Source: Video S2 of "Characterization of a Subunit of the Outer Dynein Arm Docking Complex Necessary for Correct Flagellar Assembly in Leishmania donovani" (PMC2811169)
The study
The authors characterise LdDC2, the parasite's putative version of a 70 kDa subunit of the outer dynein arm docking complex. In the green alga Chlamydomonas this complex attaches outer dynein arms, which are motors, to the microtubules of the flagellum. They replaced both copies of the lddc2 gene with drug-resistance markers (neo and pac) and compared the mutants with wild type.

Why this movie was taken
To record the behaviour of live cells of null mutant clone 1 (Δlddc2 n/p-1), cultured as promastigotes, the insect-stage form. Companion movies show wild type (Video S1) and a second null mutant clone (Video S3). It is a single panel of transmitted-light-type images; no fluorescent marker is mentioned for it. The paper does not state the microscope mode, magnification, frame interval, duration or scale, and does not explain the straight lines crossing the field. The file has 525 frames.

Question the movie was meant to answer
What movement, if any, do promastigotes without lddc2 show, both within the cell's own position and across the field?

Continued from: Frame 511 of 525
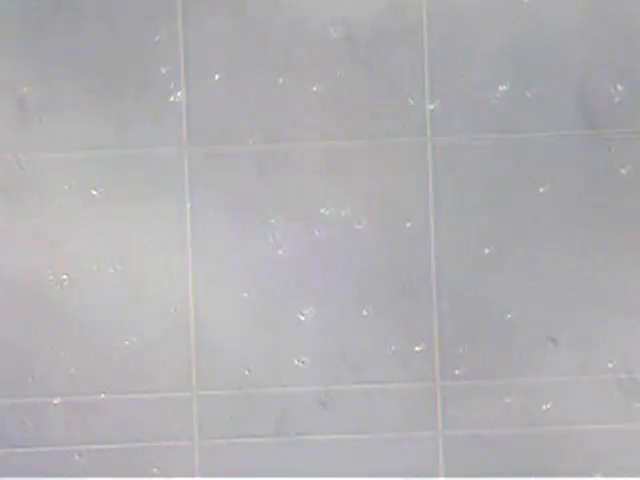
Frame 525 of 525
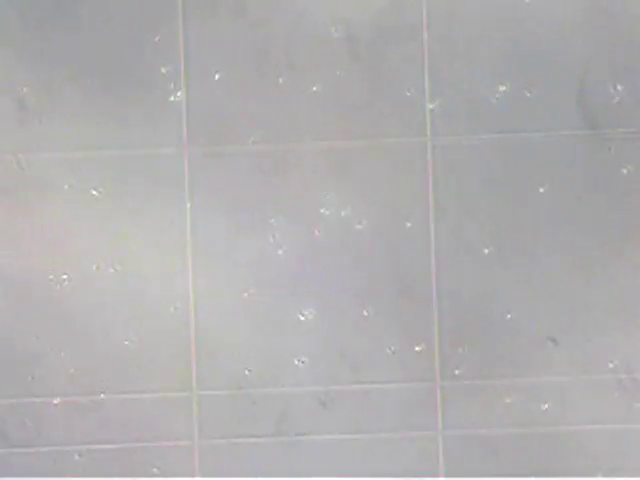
The Δlddc2 promastigotes end the record without swimming: single cells and clumps on both sides of the long lines finish where they were. The exception is again the free cell beside the upper right-hand long line, which turns and jumps most of a body length along it within a few frames, away from the cell lying on the line. The lines and neighbours stay put. If playback is near real time, this is too fast for Brownian motion of a body this size, so an occasional weak flagellar stroke, or a tug on a tether, is the likelier cause. A very local flow cannot be excluded.

A faint cell left of the bright pair near the lower right-hand line becomes clearer in place, through a small change in depth or compression. The cell on the long line and the oblique cell between the paired horizontal lines still wriggle to the end.

Overall, most cells are still, a minority wriggles or is nudged about, and none makes a directed run. Weak bending without effective propulsion would fit loss of outer-arm power, but the movie shows neither which arms are missing nor whether cells adhere.

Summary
A Leishmania promastigote normally swims when dynein arms slide the microtubule doublets of its flagellum, bending it into waves. In Chlamydomonas, the docking complex anchors the outer arms that supply much of this power. The Δlddc2 promastigotes, lacking its putative 70 kDa subunit, make no directed run from frame 1 to frame 525. Most single cells and clumps do not move at all against the ruled lines.

A minority wriggles in place throughout. The cell on the upper right-hand long line, the lower right-edge cell and an oblique cell between the paired horizontal lines change outline from frame to frame, while equally bright neighbours stay the same. The oblique cell's change tends to recur about every four frames. Weak flagellar bending is the likeliest cause.

Loose cells also shift by up to about 14 µm, if the rulings are standard. Several were displaced together near frames 113–122, as the chamber moved slightly and the focus changed, then partly or fully crept back. This fits a fluid pulse or a tether, not swimming. The lower central clumps' ovals, as in frames 173–225, follow the focus.

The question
For movement across the field, the answer is clear for the cells that can be followed: none swims. In the wild-type movie, whose rulings have the same spacing, at least six cells cover about 140–440 µm, some at 15–30 µm per 30 frames. Known L. mexicana promastigotes average 18 µm per second (PMC8238501), so playback is probably near real time. Some wild-type cells also stay put, so adhesion occurs there too. In the second clone, up to frame 300, no cell crosses the field and some also wriggle.

For movement within a cell's own position, the answer is yes for a few cells, compared frame by frame (for example 300–334 and 398–415). Flagella are not clearly resolved, so waveform, true beat rate and the motors responsible remain unknown. A stuck cell may look like a weak one, and only an lddc2 add-back would tie the defect firmly to the gene.

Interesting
1. Some mutants wriggle without travelling (best in frames 300–334). In L. mexicana, deleting dDC2 strips outer arms from the distal flagellum, making the tip-to-base swimming beat rarer and slower (PMC11971395), while a base-to-tip beat near 5 Hz turns normal cells (PMC7595685). If LdDC2 acts like dDC2, a residual beat of that kind could rock cells without propelling them. I am confident of the wriggling, not of its waveform, since faster beats could be undersampled. High-speed imaging of single flagella would decide.

2. Loose cells are displaced, then come back. The brighter member of the small upper right group swings about a body length toward the long line and returns (frames 215–395). They could be tethered by their flagella or carried by sloshing fluid. I am confident of the displacement, less so of the cause. The free cell's quick jump at frames 515–518 looks more active. Tracking beads and fixed mutant cells alongside would separate these.

3. Several cells remain in small groups. In T. brucei procyclic cells, paralysed mutants stay joined at their posterior ends, and agitation frees them (PMC1579245). The same could happen here, or cells may simply adhere. The grouping is likely real; its cause is a guess. Counting nuclei and kinetoplasts, and testing whether gentle shear separates the groups, would help.

